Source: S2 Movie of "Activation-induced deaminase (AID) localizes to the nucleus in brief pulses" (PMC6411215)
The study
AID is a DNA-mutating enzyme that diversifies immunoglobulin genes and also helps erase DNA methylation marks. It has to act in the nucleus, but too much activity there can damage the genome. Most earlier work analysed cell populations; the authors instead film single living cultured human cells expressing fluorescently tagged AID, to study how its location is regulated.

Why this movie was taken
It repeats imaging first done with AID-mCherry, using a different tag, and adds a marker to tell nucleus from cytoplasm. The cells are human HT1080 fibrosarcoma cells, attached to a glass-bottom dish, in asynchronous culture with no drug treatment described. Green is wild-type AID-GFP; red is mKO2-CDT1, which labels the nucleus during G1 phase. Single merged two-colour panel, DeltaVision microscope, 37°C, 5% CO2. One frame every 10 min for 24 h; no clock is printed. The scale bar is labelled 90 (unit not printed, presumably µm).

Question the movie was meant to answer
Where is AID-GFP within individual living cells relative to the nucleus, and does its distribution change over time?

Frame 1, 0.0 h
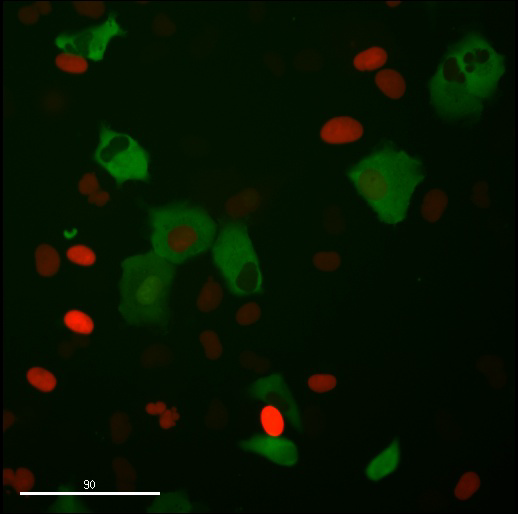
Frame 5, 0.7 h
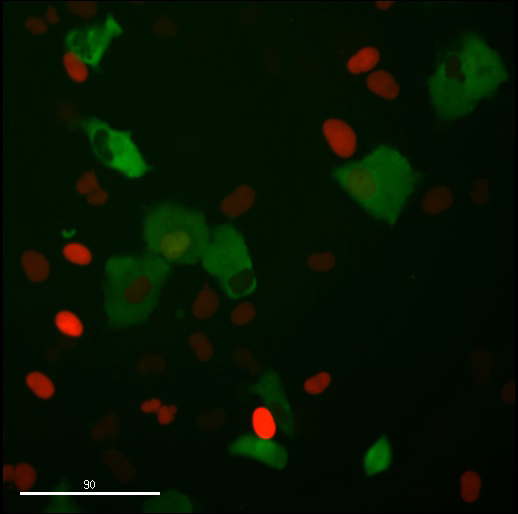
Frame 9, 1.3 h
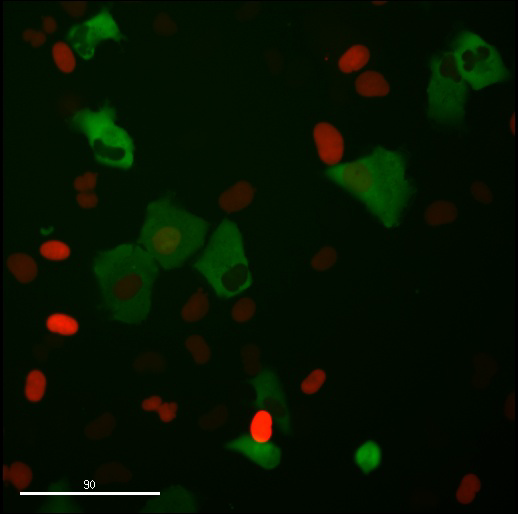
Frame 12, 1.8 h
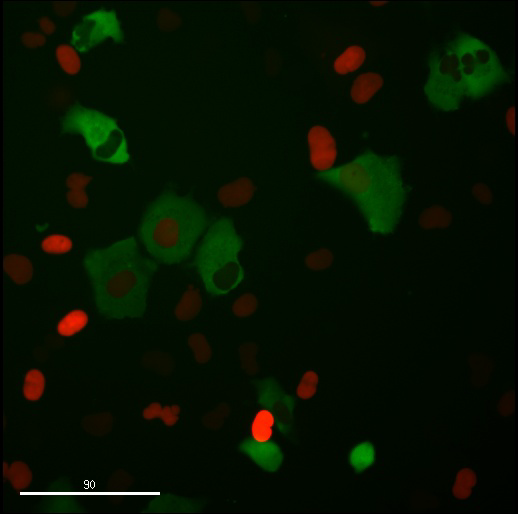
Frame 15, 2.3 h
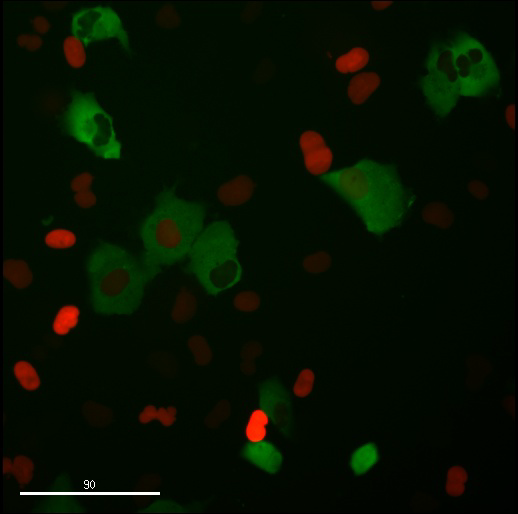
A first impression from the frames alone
AID enters the nucleus as CDT1 leaves it, so AID pulses may be transient nuclear envelope ruptures rather than regulated import. Seen: when AID fills the central nucleus (about 0.5-0.7, 1.0, 8.0 and 9.2 h), nuclear CDT1 falls and cytoplasmic CDT1 rises. When AID clears, CDT1 returns. The left cell shows the recovery half at 0.0-0.5 h. Established: a change in AID import, or in CRM1 export of AID alone, would not release an unrelated nuclear protein. Interphase ruptures are known to mix compartments for minutes to about an hour. Inference: the marker added only to outline the nucleus also reports its integrity, and AID's pulses may start with a breach, with export then clearing the protein. This would change what a 'nuclear pulse' means for access to the genome. The pulses at 5.2 and 16.2 h gave no usable CDT1 leak, so a second route is possible.

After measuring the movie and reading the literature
Some AID pulses look like nuclear envelope ruptures
In 7 of 10 pulse onsets inspected, the nuclear marker CDT1 clearly spilled out as the DNA-mutating enzyme AID entered, and neighbours with no visible AID spilled CDT1 too, so at least some AID "pulses" are probably brief breaks in the nuclear barrier.

Missing tests come first: there is no rupture marker, no interval under 10 minutes and no blind census of pulses. Rupture is inferred; exchange is seen.

AID mutates DNA, and the source paper reads its half-hour nuclear appearances as pulses like those of P53 or NF-kB. The first reader noticed that CDT1, present only to outline the nucleus, seems to leave as AID arrives.

It does, in some events. In the S2 central cell CDT1 fell 38%, 30%, 19% and 27% at four pulse onsets while surrounding cytoplasm gained red and AID N:C rose. Area and neighbours were steady. Across S2 and S3, 7 of 10 onsets I inspected in images show a clear leak, in four cells; two are borderline and one shows none. I chose these partly because they leaked. Automated lists are harsher: 4 of 11 AID-rise steps in S2 and 2 of 57 in S3 leaked, although the S3 list contains errors. One S3 leak had no AID rise. Step-by-step correlation is null, and the red budget does not close.

The strongest new evidence is in neighbours with no visible AID. Eleven leak steps, in 6 of 103 S2 tracks, pass the same test. At frame 6 one such nucleus lost 39% of CDT1, filled its cytoplasm with red haze and recovered one frame later. AID crosstalk cannot produce this, and visible AID is not required.

In S10 and S11, export-deficient AID escapes as AID-GFP enters in 5 of 6 leak steps, and the paper reports 94% synchrony over 31 events. Yet only 15 of 157 automated AID-rise steps there show an F193A drop. P53 in S12 does not support the idea.

Brief rupture best explains the exchanging events (about 80%). The same line ruptures spontaneously in 5-10% of wild-type cells, with a 23-minute recovery halftime (PMC4962089). A pore or transport collapse without a tear remains possible. For all HT1080 pulses I put rupture as the main cause at only 55%: the paper's second example shows AID entry without CDT1 loss, though with a herniation beside the nucleus. Fast CDT1 reimport could hide a leak, but that is untested. AID above cytoplasmic level needs retention or import as well.

Fig 1B cell 1 plots the CDT1 drop without comment; I found no mention of rupture in the text read. Rupture is well known; linking it to published AID pulses appears new within open PMC searches. BAF or cGAS with AID-GFP and an inert nuclear reporter at 30-second intervals would decide it.

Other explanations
For exchanging events:
1. General pore-permeability or transport (Ran-gradient) collapse without a tear (~15%). For: moves AID in and CDT1 out in any cell. Against: abrupt onset, one-frame recovery, herniations beside some pulses. Not excluded.
2. Artefact of focus, exposure, bleaching, crosstalk or compression (<4%). Against: neighbours steady in the same frame, area unchanged, ring rises as nucleus falls, AID bleed would raise red; leaks occur in cells with no green.
3. CDT1 degradation or mitosis (<1%). Against: recovery in 10-40 min, no division seen.
For all pulses:
4. A regulated AID-only import/export change for some or most pulses (~30% that it explains most). For: pulses with no CDT1 dip. Against: cannot release CDT1 or explain leaks without visible AID; the paper's 94% F193A synchrony, though F193A is itself AID.
5. Phototoxicity or culture stress raising the rupture rate: compatible with rupture, untested. Leaks occur early (first 3.5 h) and at 8-16 h.

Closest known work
PMC4962089 (opened, passages): nearest. Spontaneous reversible ruptures in HT-1080 with escape and recovery of a nuclear reporter, wild-type 5-10%, recovery halftime 23 min, reduced by blebbistatin. Same line and event type; no AID. It cites De Vos 2011 (not opened) for transcription-factor mislocalisation in ruptures.
PMC6411215 (source, opened): same cells; draws the CDT1 drop, does not discuss it, reads pulses as regulation.
PMC13761373 (abstract only): blebs form first and then rupture repeatedly; no AID.
PMC7529418 (abstract only): spontaneous ruptures in cultured cells.
PMC3852760, PMC4914351 (abstracts only): DNA damage leads to nuclear AID.
Left as new: identifying some published AID pulses as probable ruptures. Searches covered only titles and abstracts in open PMC.

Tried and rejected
Continuous AID-CDT1 coupling: null for nuclear CDT1 in both movies, opposite sign for ring CDT1 in S3. S3 track 43 (many false AID rises) excluded; S3 tracks 4, 30, 38 judged tracking or motion errors after viewing; late S3 track 15 rises look like ring-background errors but were not viewed. S3 track 7 f3 passes in a check but not the recovery criterion of a check, because CDT1 stayed low one more frame. S2 track 13 f109 (23% area change) and edge track 0 dropped. S12: 10 P53 candidates, 9 AID-negative, five in one track, no link to AID rises. S8 track 17 suspect. Leak rate 4/388 steps in AID-positive v 11/4,898 in AID-negative S2 nuclei: not interpreted (one cell supplies all four); it leaves open that visible AID raises the rate. A check gave no output, rerun as 30-32.

